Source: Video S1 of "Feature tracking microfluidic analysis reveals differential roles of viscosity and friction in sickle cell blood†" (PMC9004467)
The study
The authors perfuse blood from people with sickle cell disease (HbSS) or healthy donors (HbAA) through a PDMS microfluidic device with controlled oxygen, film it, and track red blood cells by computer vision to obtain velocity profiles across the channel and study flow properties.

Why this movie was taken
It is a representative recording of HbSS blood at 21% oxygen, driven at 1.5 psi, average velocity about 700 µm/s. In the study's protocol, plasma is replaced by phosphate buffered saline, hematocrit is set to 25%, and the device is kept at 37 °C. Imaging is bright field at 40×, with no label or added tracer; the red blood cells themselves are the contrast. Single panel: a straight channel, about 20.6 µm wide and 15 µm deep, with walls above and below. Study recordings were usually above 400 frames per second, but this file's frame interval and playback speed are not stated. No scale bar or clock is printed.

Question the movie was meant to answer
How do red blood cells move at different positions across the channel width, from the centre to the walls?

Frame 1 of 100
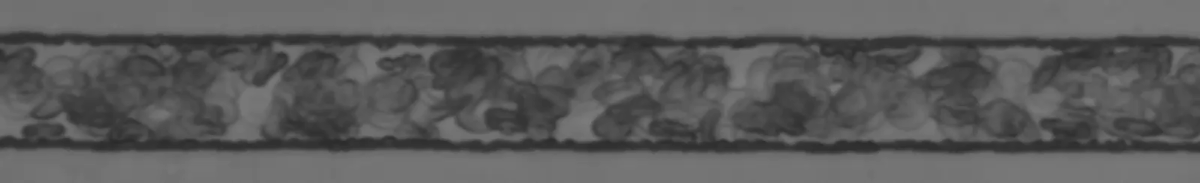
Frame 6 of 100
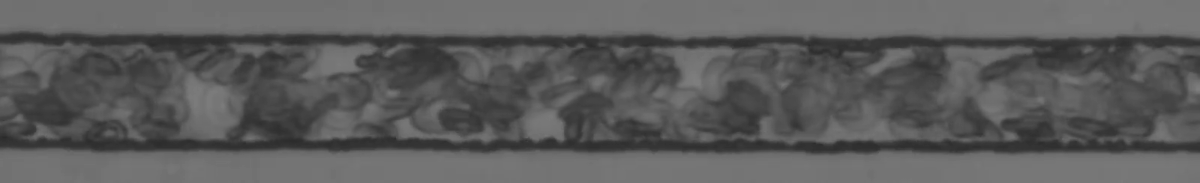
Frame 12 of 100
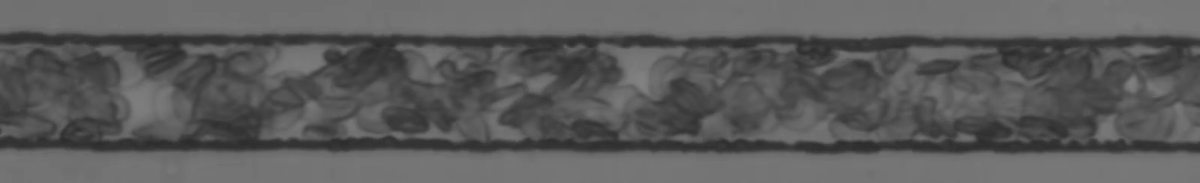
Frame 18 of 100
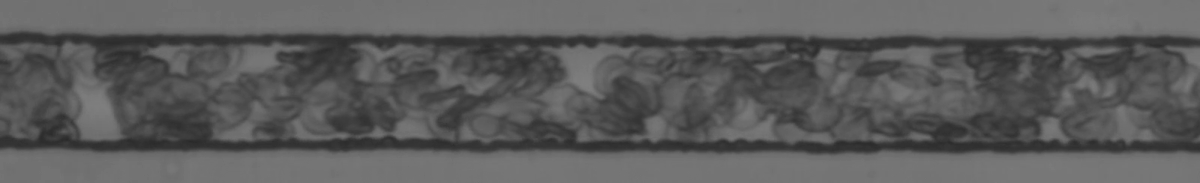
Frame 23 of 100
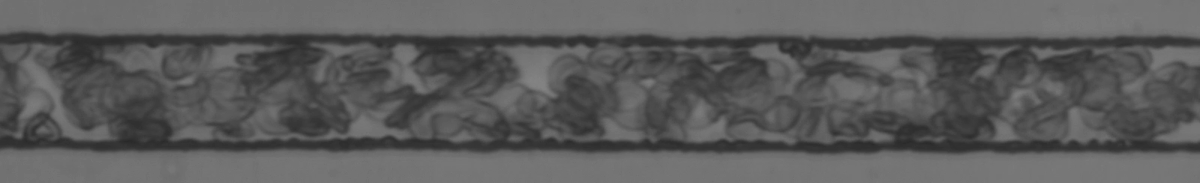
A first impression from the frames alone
A creeping upper-wall cell speeds up in steps without stopping or gathering neighbours. Seen: this cell moves about 0.3 µm per frame until about frame 38, then about 0.5 µm per frame once dense core groups overlap it; core cells move about 1.9 µm per frame. Groups pass by frames 48 and 62 with no visible capture. Established: in viscous flow a near-wall cell moves slowly without any bond, and passing cells can drag on it. Inference: crowd passage may pull the cell along, loosen weak contacts or shift it slightly off the wall. Speed that depends on crowding would make near-wall velocity a function of local hematocrit as well as position.

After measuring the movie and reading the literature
One wall-hugging blood cell speeds up once
One red cell creeping along the channel wall sped up once, by about 1.7 times, just as it left a shallow dip in the wall and a group of cells reached it, so this movie cannot separate the wall's shape from crowding as the cause.

The evidence is one cell, one change of speed and one movie, and two possible causes arrive together, so the cause is not settled.

A red cell pressed against the upper wall creeps downstream at about one sixth of core speed while the rest of the blood passes it. The first reader's numbers hold: about 0.32 µm per frame before frame 38 and about 0.5 µm after. Two corrections are needed. The increase is a single step near frame 40, far better fitted than a smooth rise, with no support for a second step before frame 66. And the cell did not begin slow: in frames 1-11 it moved at 2.1-2.3 pixels per frame before falling to about 1.5. Core flow was steady, so the pump is not responsible.

The first reader did not mention the wall. It has a fixed recess 3-4 pixels deep between about x 756 and 820. The cell slows on entering and speeds up as its leading edge reaches the far shoulder. Its speed follows wall height with r = 0.91, better than any of 236 displaced profiles. That relation is clear in one of four tracked wall cells, weak in a second and reversed in two, on noisy tracks. The cell protrudes further by frames 61-65, but this was not seen at the step itself. Deeper reach into sheared fluid is therefore inferred as the cause.

Crowding remains a serious rival. A dense group touches the cell at frames 40-43. Speed correlates with density just upstream (rho 0.83, or 0.68 after detrending) and beside it (r = 0.55), and dense cells remain beside it afterwards. Against this, similar density accompanied slow or falling speed in frames 1-20 and 26-31. Across about 600 space-time blocks per wall, near-wall velocity showed no positive link to core density. So the general proposal that near-wall speed depends on local hematocrit is unsupported in this movie, while a push on this particular cell is possible. Adhesion and drift in depth are untested.

The paper presents this video as showing cells sliding near walls and plots scattered near-wall speeds in Fig. 2e; its four-frame tracking cannot show one cell's history. Marginated cells, collisions and rotation in shear are known. What is left is one time course, useful mainly as a caution that wall relief can confound near-wall speed. Isolated cells crossing the same recess, with depth imaging and healthy blood, would decide it.

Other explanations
1. Crowd contact pulls or displaces this cell: about 35% as main cause.
FOR: dense cells reach it at frames 40-43, the break. Speed against density just upstream, rho 0.83 raw and 0.68 detrended; against full-depth density, 0.68 raw and 0.35 detrended. Adjacent density in 5-frame blocks, r = 0.55, 4.4% of displaced windows as good. Near density stays high in frames 44-66, so the lasting speed does not exclude it.
AGAINST: adjacent density was 0.27-0.35 in frames 1-20 and 26-31 while the cell was slowing or slow. Speed in frames 36-41 was already 1.93 px/frame with mean adjacent density 0.07, but that window ends at first contact, so this is weak.
Broader claim, near-wall speed as a function of local hematocrit: no positive link on either wall, rho 0.014 (n = 602 blocks) and -0.013 (n = 601). Density nearer the wall gives -0.033 and, lower wall, -0.109 (p = 0.008). The same velocimetry recovered the cross-channel profile and a wall-band occupancy link, -0.36 and -0.21. Blocks mix cells and do not test rare contacts.

2. Drift in depth, out of a corner or floor layer: about 15%. FOR: outline changes and the cell is far slower than its row's average. Untestable, no depth data.

3. Release of weak adhesion: about 3%. FOR: abrupt break. AGAINST: no pause, faster before it was slow, PBS and bare PDMS. Untested.

4. Artefact (pump, stage, tracking): about 2%. Steady core speed, fixed wall, both edges agree.

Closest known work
Nearest: PMC9004467 (source, opened): same movie, near-wall sliding and scattered slow near-wall points. Left as new: only the time course of one cell.
PMC10686556 (opened, passages): small or stiff aberrant red cells, including sickle cells, marginate, with cell-cell collisions as a transport mechanism. Simulation with smooth walls; no step in one cell's speed in the passages read.
PMC5712576 (opened, passages): hardened red cells keep near arteriole walls, and collisions are invoked for their lateral position; it measures position, not speed over wall relief.
PMC8767062 (opened, passages): oxygenated sickle and healthy red cells tumble, flip-flop, roll and tank-tread in wall shear; isolated cells in viscous dextran.
PMC4926118 (opened, passages): textured channel wall alters local near-wall flow; tracer particles, not blood.
PMC5937607 (abstract only): slow stiff infected cells raise local hematocrit, nearly the converse direction.

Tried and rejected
Template tracking: tracks diverged with box height and slipped onto passing cells, so edges were tracked instead. Speed peak at frames 66-75: weak edge while cells merge, not trusted. Lagged density correlations: peaks at inconsistent lags (near-density leads by none, r 0.56 at -4; upstream 0.51 at -2; core 0.40 at +2 to +4), too few independent events. Three other wall cells as controls: block speeds jump implausibly when dense cells cross (0.2 to 2.3 px/frame, lower left); density correlations r = 0.49, 0.29, -0.06, which neither prove nor disprove crowd pull. By eye the lower-left cell keeps a fairly even slope under several crossings.

